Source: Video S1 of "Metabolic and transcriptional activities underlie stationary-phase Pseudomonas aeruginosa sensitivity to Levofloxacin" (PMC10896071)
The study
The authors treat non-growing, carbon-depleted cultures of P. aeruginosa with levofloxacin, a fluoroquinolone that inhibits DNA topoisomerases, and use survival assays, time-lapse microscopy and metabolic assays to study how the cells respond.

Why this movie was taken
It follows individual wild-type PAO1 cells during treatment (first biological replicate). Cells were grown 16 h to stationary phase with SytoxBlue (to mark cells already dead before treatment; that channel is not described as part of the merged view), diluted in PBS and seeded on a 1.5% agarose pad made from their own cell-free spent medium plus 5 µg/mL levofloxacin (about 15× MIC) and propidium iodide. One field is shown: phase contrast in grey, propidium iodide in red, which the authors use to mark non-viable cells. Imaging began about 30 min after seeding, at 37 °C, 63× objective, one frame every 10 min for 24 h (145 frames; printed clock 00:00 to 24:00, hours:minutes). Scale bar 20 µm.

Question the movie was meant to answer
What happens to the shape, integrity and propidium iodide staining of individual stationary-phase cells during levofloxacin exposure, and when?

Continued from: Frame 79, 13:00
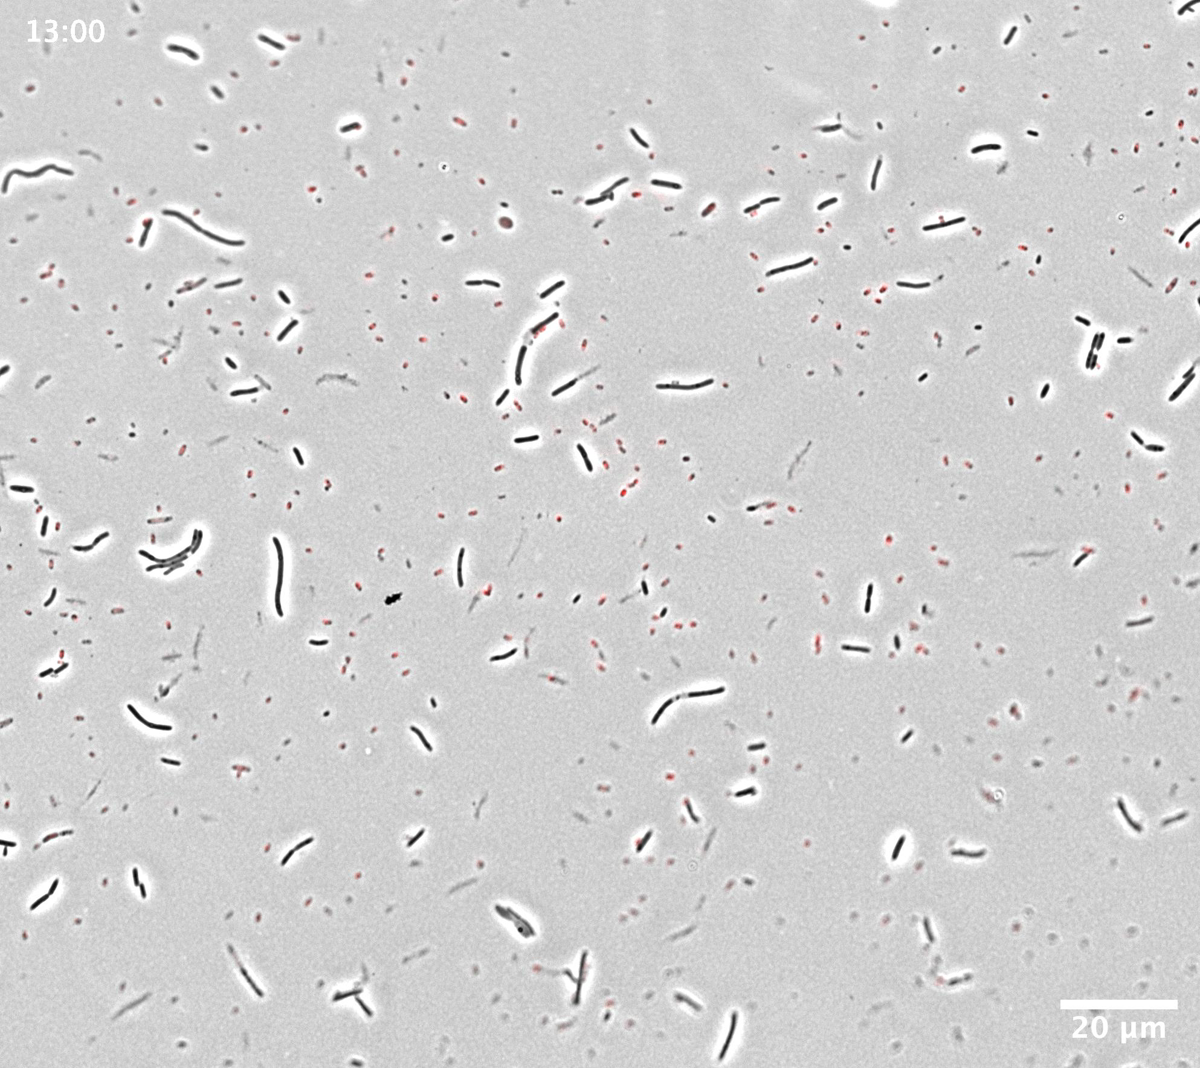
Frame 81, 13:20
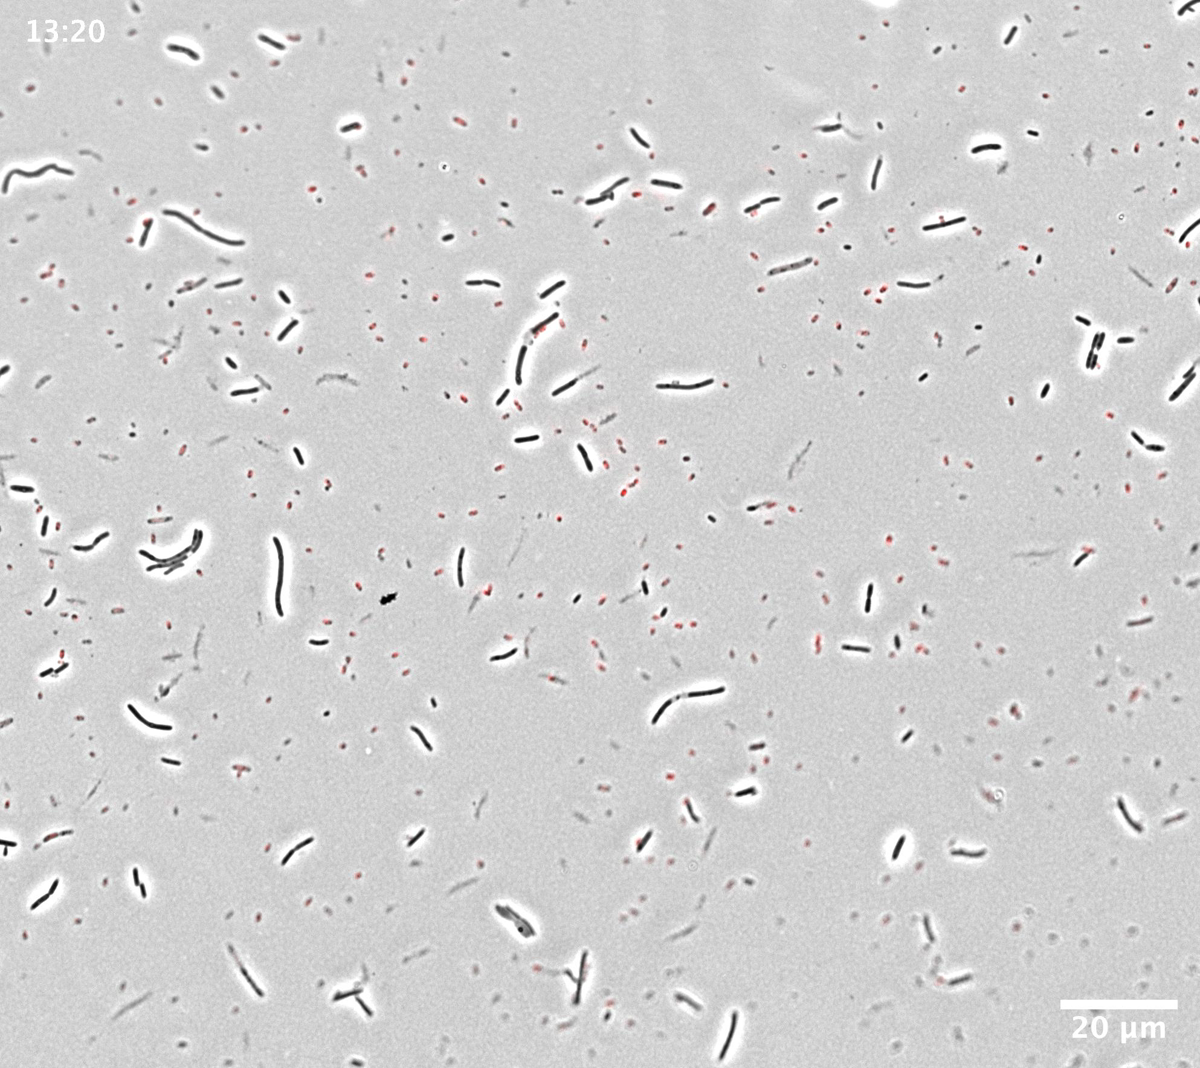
Envelope failure continues cell by cell, with no measurable growth in the surviving long rods. The stained sphere above centre has collapsed by 13:10 into a small, pale remnant that lies along the old rod and keeps only a faint trace of propidium iodide. Its membrane thus admitted the dye while nucleic acids were still inside, and the weakened envelope then probably burst and released most of them. This shows directly how a clearly dye-positive cell can fade toward the detection limit within ten minutes.

Right of centre, in the upper half, a rod about 8 µm long is dense at 13:00 but pale, granular and faintly stained by 13:10, and little changed at 13:20. It loses its cytoplasm abruptly yet keeps a rod-like outline with some nucleic acid, so content loss need not leave a dye-free ghost. No sphere is caught, but one lasting under ten minutes could be missed. Most other dense cells are unchanged, including the lower-centre rod, whose mid-length gap persists between two dense halves.

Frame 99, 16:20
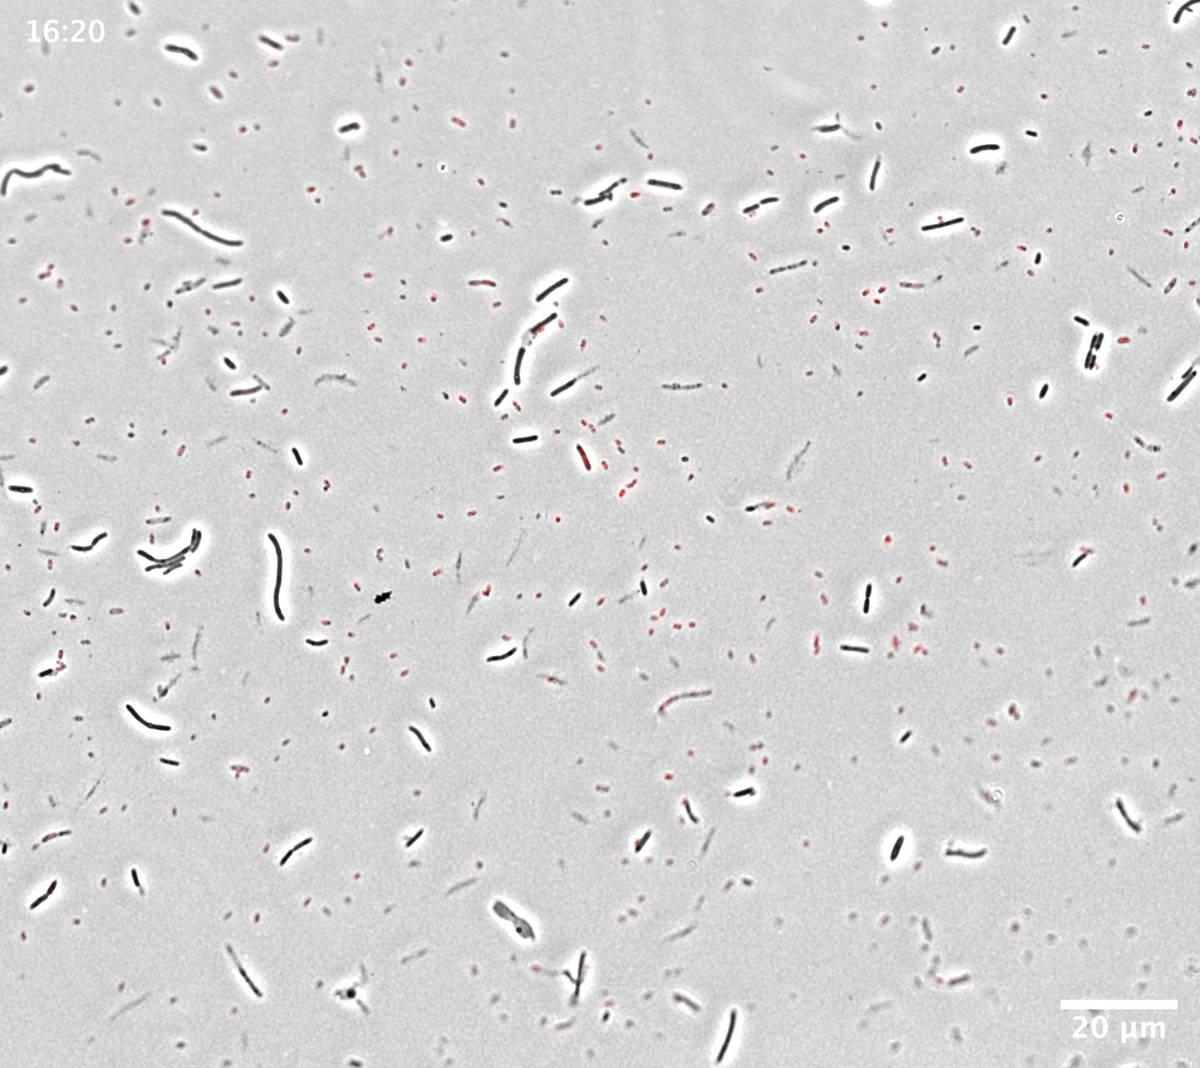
Lysis continues, and several long rods now show the steps that precede it. In the curved lower-centre rod the left half begins to pale from about 13:30-13:40 while the mid-length gap fills. The right half stays dense until about 14:00, both are joined and grey at 14:10, and the whole outline is pale and stained at 14:20. In a 10 µm rod above centre, a gap opens by 13:50 and lasts almost two hours. Then the right half spreads into it at 15:50 and stains at 16:00, and the entire rod is a nearly dye-free ghost by 16:10. The halves thus fail in sequence within a shared outline. Probably the retracted cytoplasm loses its inner membrane and floods the space, before the outer envelope gives way. The ghosts are shorter, about 7 µm for the second rod, as expected when turgor stops stretching the wall.

Dye can also enter first. A short central rod stains at 16:10-16:20 while still dense, and one toward the right stains gradually from 14:20, so membrane leakage can precede content loss. A rod left of centre is a ghost by 15:20, and a lower-left rod has collapsed to a small dark sphere by 16:10.

The tall left-centre rod extends from about 13.5 to nearly 15 µm and a few shorter rods add about 1 µm, so slow wall synthesis persists in a small minority.

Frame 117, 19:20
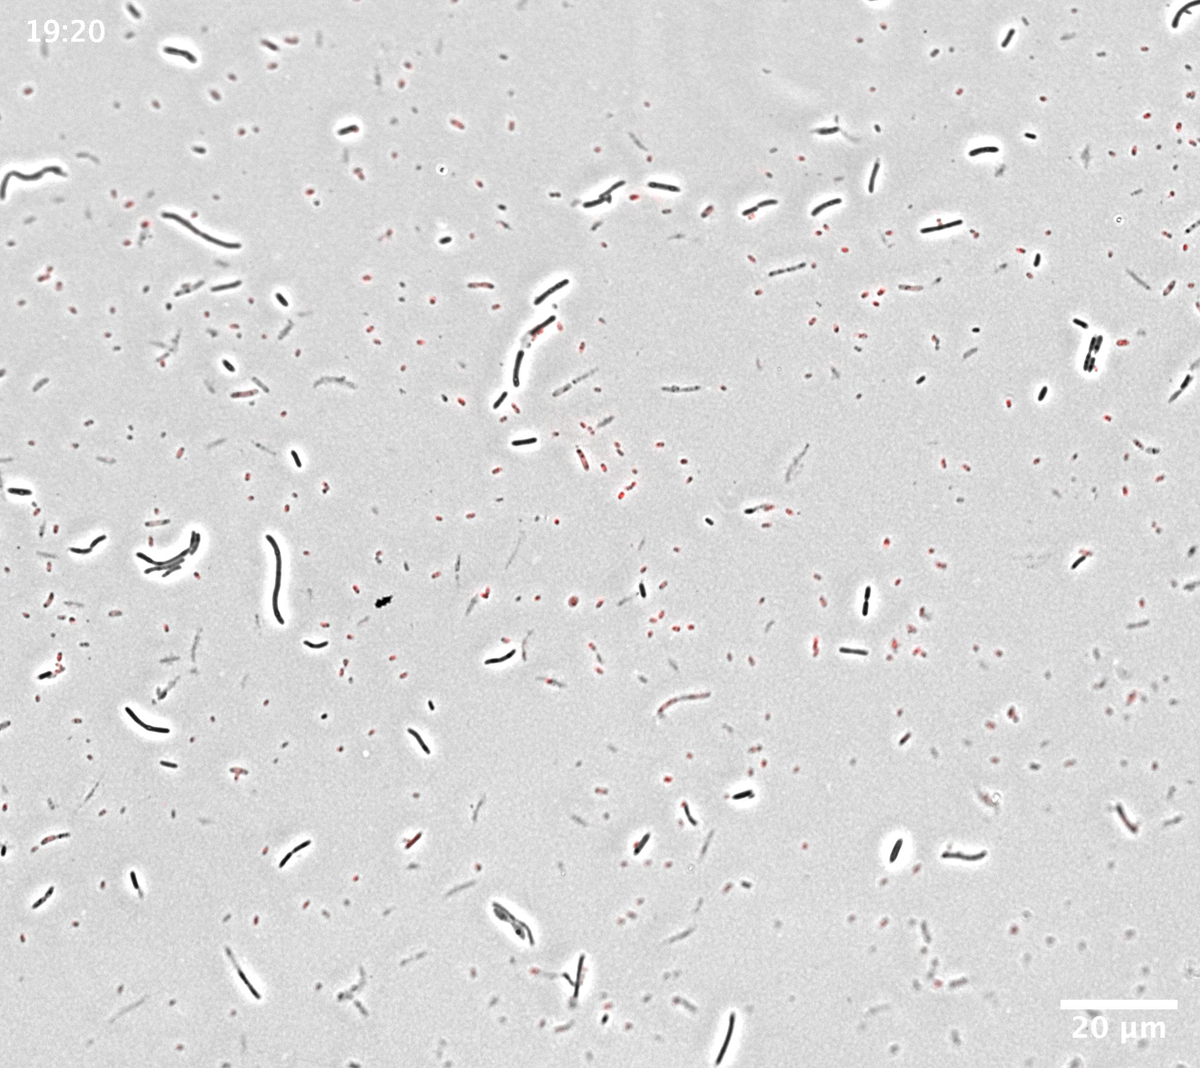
Both growth and lysis have slowed sharply. Only a handful of rods still lengthen measurably: the tall left-centre rod reaches about 15.5 µm and some of 3-7 µm add 0.4-0.8 µm, while most do not change. Few dense cells empty in these three hours, so the most lysis-prone cells have probably already gone.

A short central rod shows that the steps of death can separate, as in the sphere that lingered early in the movie. It is paler but still a rod at 16:40 and a sphere by 16:50; it takes up propidium iodide gradually from about 17:10-17:20 and is still intact and stained at 19:20. Its wall apparently lost rod shape before its membrane admitted much dye, and low turgor probably spared it from bursting. By contrast, the lower-left dark sphere is a pale remnant by 17:20, so rounding does not fix the outcome.

The dense half of the central rod that emptied at one end by 12:00 survives alone for six hours, stains at 18:00 and is nearly dye-free by 18:20. A sealed septum had evidently protected it, and its dye-positive stage again lasts about 20 minutes. Leakage without rounding also continues: a lower-right rod stains by 18:50, a short rod at lower left-centre by 19:00, and the dense central rod stained at 16:20 pales in place. Many dense, dye-excluding cells remain, though their viability is unknown.

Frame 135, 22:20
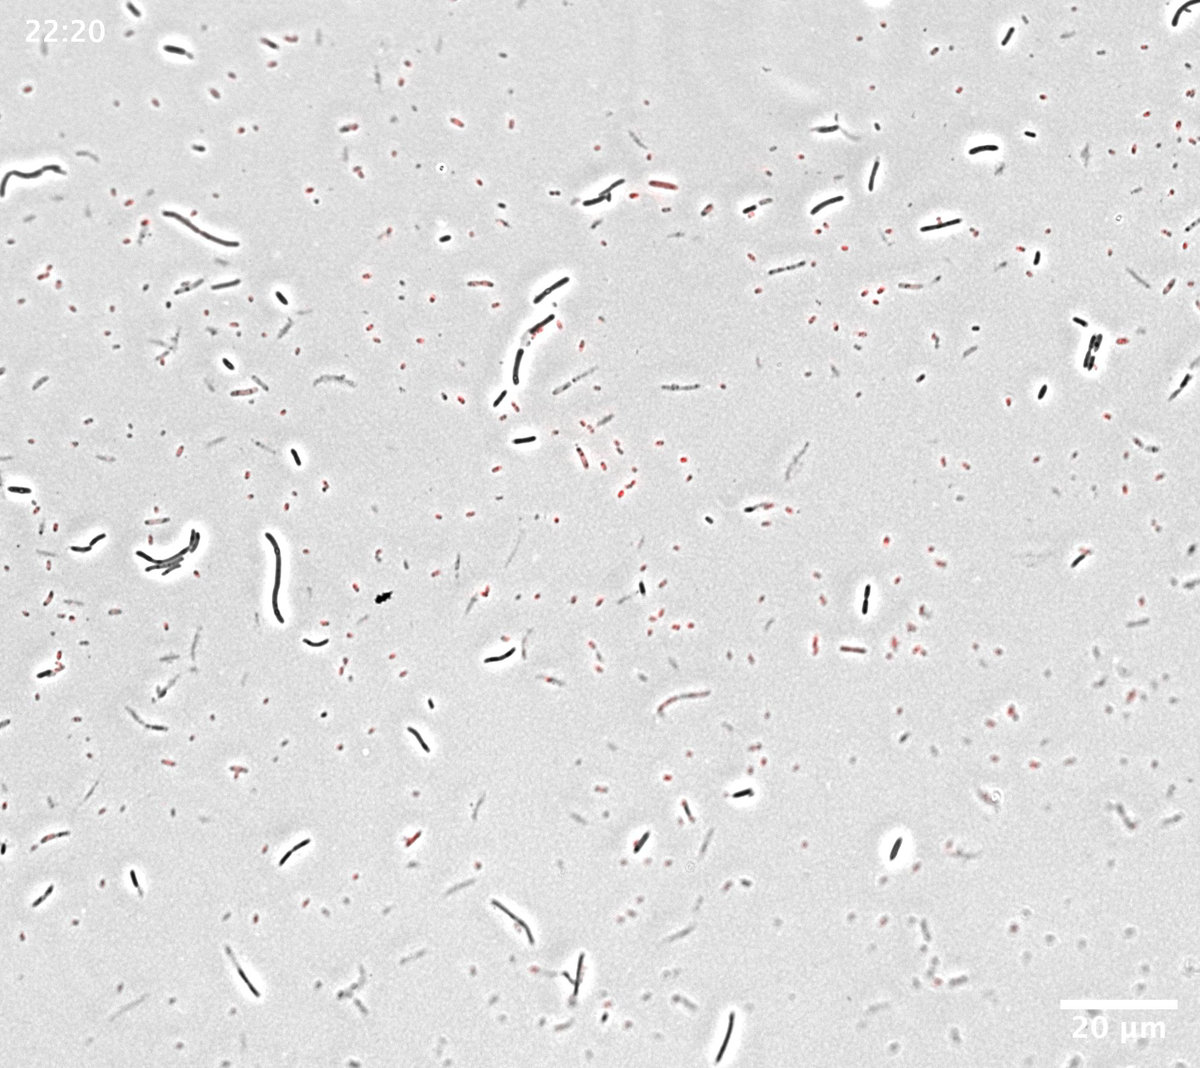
Growth has now essentially stopped, with the tall left-centre rod near 15.5 µm and almost no other rod adding length, while a few envelopes keep failing by both routes. At lower right, a long curved rod stays dense until 21:40, is a single sphere at 21:50-22:00 and only faint debris by 22:10, so wall failure still precedes content loss after 21 hours. A long lower-left rod is dense at 21:30, evenly grey with its outline intact at 21:40 and a largely unstained ghost at 21:50, with no sphere captured.

At lower centre, a broad, pale cell body with a dense spot has swollen beside a neighbouring rod for hours. It empties at 20:10, leaving the rod intact and a little stained debris. It was probably a wall-weakened cell supported by its neighbour.

Other rods admit propidium iodide while keeping their shape: a short lower-left rod at 20:00 and one above centre by 21:30-21:50. These cells probably leak without catastrophic wall loss, perhaps because they have less turgor or endolysin activity, or because their energy has run out.

Staining is not an endpoint: right of centre, one of two rods lying end to end stains at 20:00 and is a nearly dye-free ghost by 20:20. The lower-right rod stained by 18:50 has faded likewise, and the stained central sphere has shrunk to a small remnant. Many dense, dye-excluding cells persist.

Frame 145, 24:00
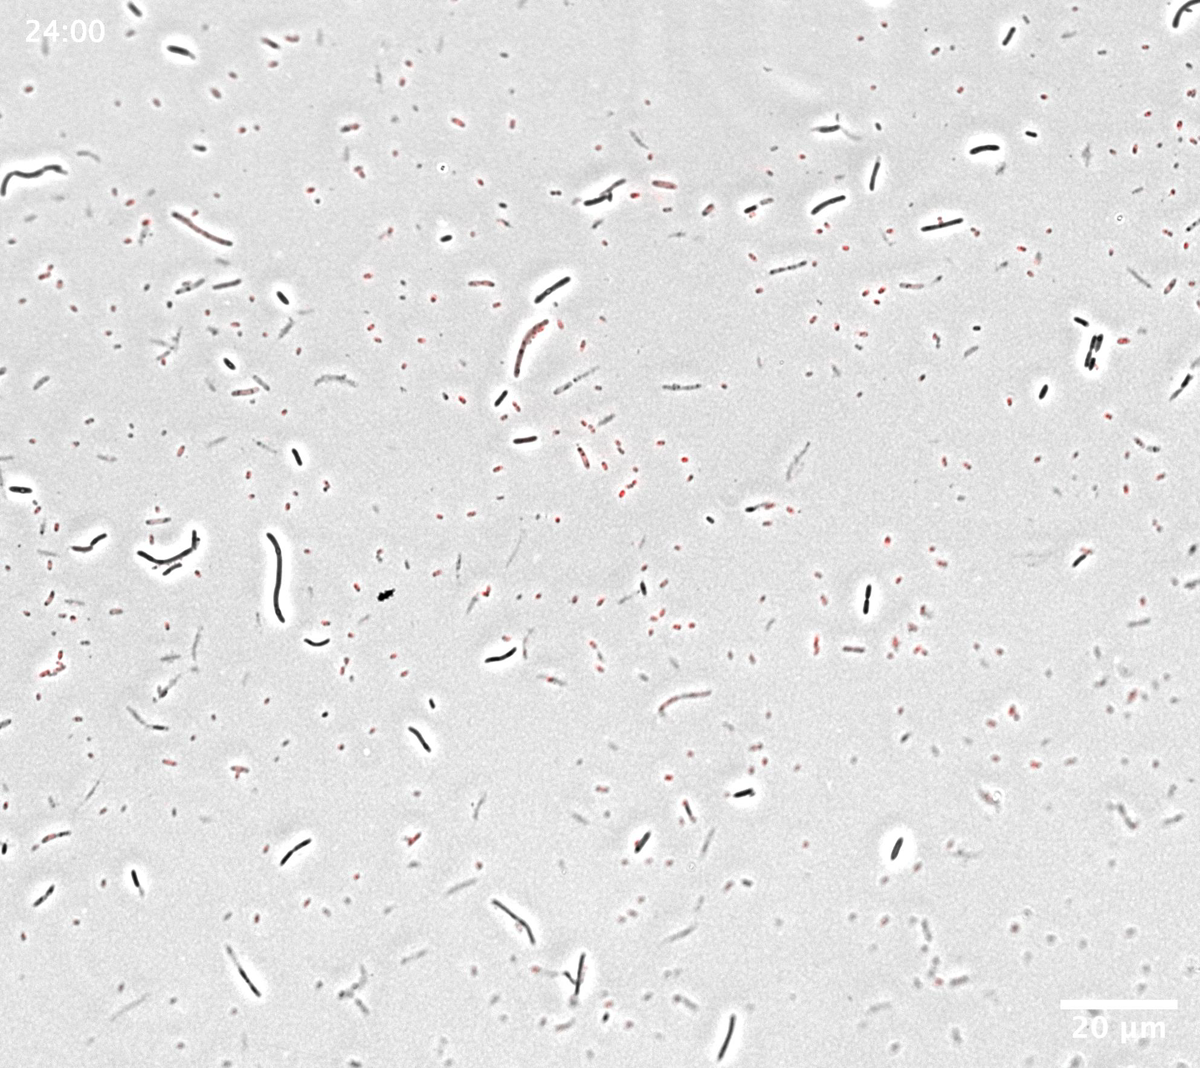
Twenty-four hours in, growth has stopped and the remaining filaments are still losing membrane integrity. The upper-left filament becomes evenly stained between 22:40 and 23:00, after which the dye signal stays level while the cell shortens from about 14 to just under 12 µm. It keeps its rod shape, so its wall probably recoils as turgor dissipates through a leaking membrane. In the left-hand cluster, one rod pales by 23:00, stains by 23:30 and is gone by 23:40, so the dye-positive stage before dispersal can be very short. A short rod lower on the left instead stains at 22:40 while dense, and still holds the dye at 24:00.

In the central chain, the gap that opened around 11:00 closes abruptly at 23:40: both dense segments turn grey together as material fills the space, with little change in total density, and the whole structure stains and shortens by 24:00. The contents were therefore redistributed inside a shared envelope rather than lost. This supports cytoplasm that had drawn back from mid-cell and flooded the space once its inner membrane failed, with dye entering only 10-20 minutes later.

The left-centre rod stays intact near 15.5 µm, and many short cells remain dense and dye-excluding. Cell death during levofloxacin exposure has thus been uneven, and only regrowth would show which of these cells are viable.

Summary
Levofloxacin traps topoisomerases on cleaved DNA, yet the visible damage here appears in the envelope. At 00:00 most starved cells are short, dense and exclude propidium iodide; a little over a third already admit it. Many dye-excluding cells resume lengthwise wall synthesis by 01:00-01:30, reaching about 7 µm by 03:00 and, in a few, about 15 µm later. Near-constant width indicates true rod growth with little division. Films of RecA-deficient cells from the same study also show elongation, so SOS cannot be its only cause.

Lysis begins around 02:10, is fastest at about 06:00-09:00 and then slows, becoming rare after about 16:20. The typical cell stops lengthening by about 09:00-12:00; a small minority grows slowly until about 19:20. Some cells round up before losing their contents, so the wall weakens before the membrane bursts. Abrupt losses are almost absent for 12 hours in the RecA-deficient films, and explosive lysis requires RecA and the endolysin Lys in biofilms (PMC4834629), which makes Lys a good candidate. Others leak while keeping their rod shape. About 105 dense, dye-excluding cells remain from nearly 300, most of them short, their viability unknown.

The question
The movie answers clearly for shape and integrity, and partly for staining and death. Intact cells elongate from about 01:00 (compare 00:00 with 09:00), then fail individually from about 02:10. Spheres precede remnants at 04:00-04:10, 12:50-13:00 and 21:50-22:10, but two cells stayed spherical for over three hours and stained slowly (04:50-08:20 and 16:50-20:00).

Dye entry varies: it can precede content loss (16:20), follow rounding, come late in a filament (22:40-24:00), or never be seen in burst ghosts. Of 279 initially dense, unstained cells tracked, about 114 lost their density, nearly all without lasting stain, and about 60 took up dye while staying dark. The number of stained objects therefore stays near 200 throughout, and propidium iodide counts underestimate death. The balance differs in the second wild-type replicate, where staining predominates. One field without a drug-free control, the SytoxBlue channel or regrowth cannot attribute every change to levofloxacin or establish survival.

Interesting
1. Growth capacity differs between neighbours on spent medium: some lengthen several-fold while others barely change. Starting length does not clearly predict loss. Reserves, recycled nutrients or residual carbon could explain the difference; its cause is not shown. Drug-free spent-medium pads, washed agarose pads and a fluorescent wall-precursor label would help.

2. Several long rods open a pale mid-length gap that later refills just before dye entry and collapse: the curved lower-centre rod (by 13:00, refilled by 14:10), a rod above centre (13:50-15:50) and the central chain (about 11:00-23:40). Density in the chain is redistributed rather than lost, suggesting retracted cytoplasm within one outer envelope. Other rods look truly septate, with one half dying hours before the other. I am moderately sure; abutting cells remain possible. Inner- and outer-membrane labels plus cytoplasmic photobleaching could test it.

3. Dying filaments shorten: about 14 to under 12 µm at upper left, and 10 to 7 µm in an earlier ghost. Burst spheres leave remnants along the old rod axis. Elastic recoil of a partly surviving wall after turgor loss is likely, though partial digestion could contribute. Osmotic shocks on untreated filaments and a *lys* mutant would separate these.

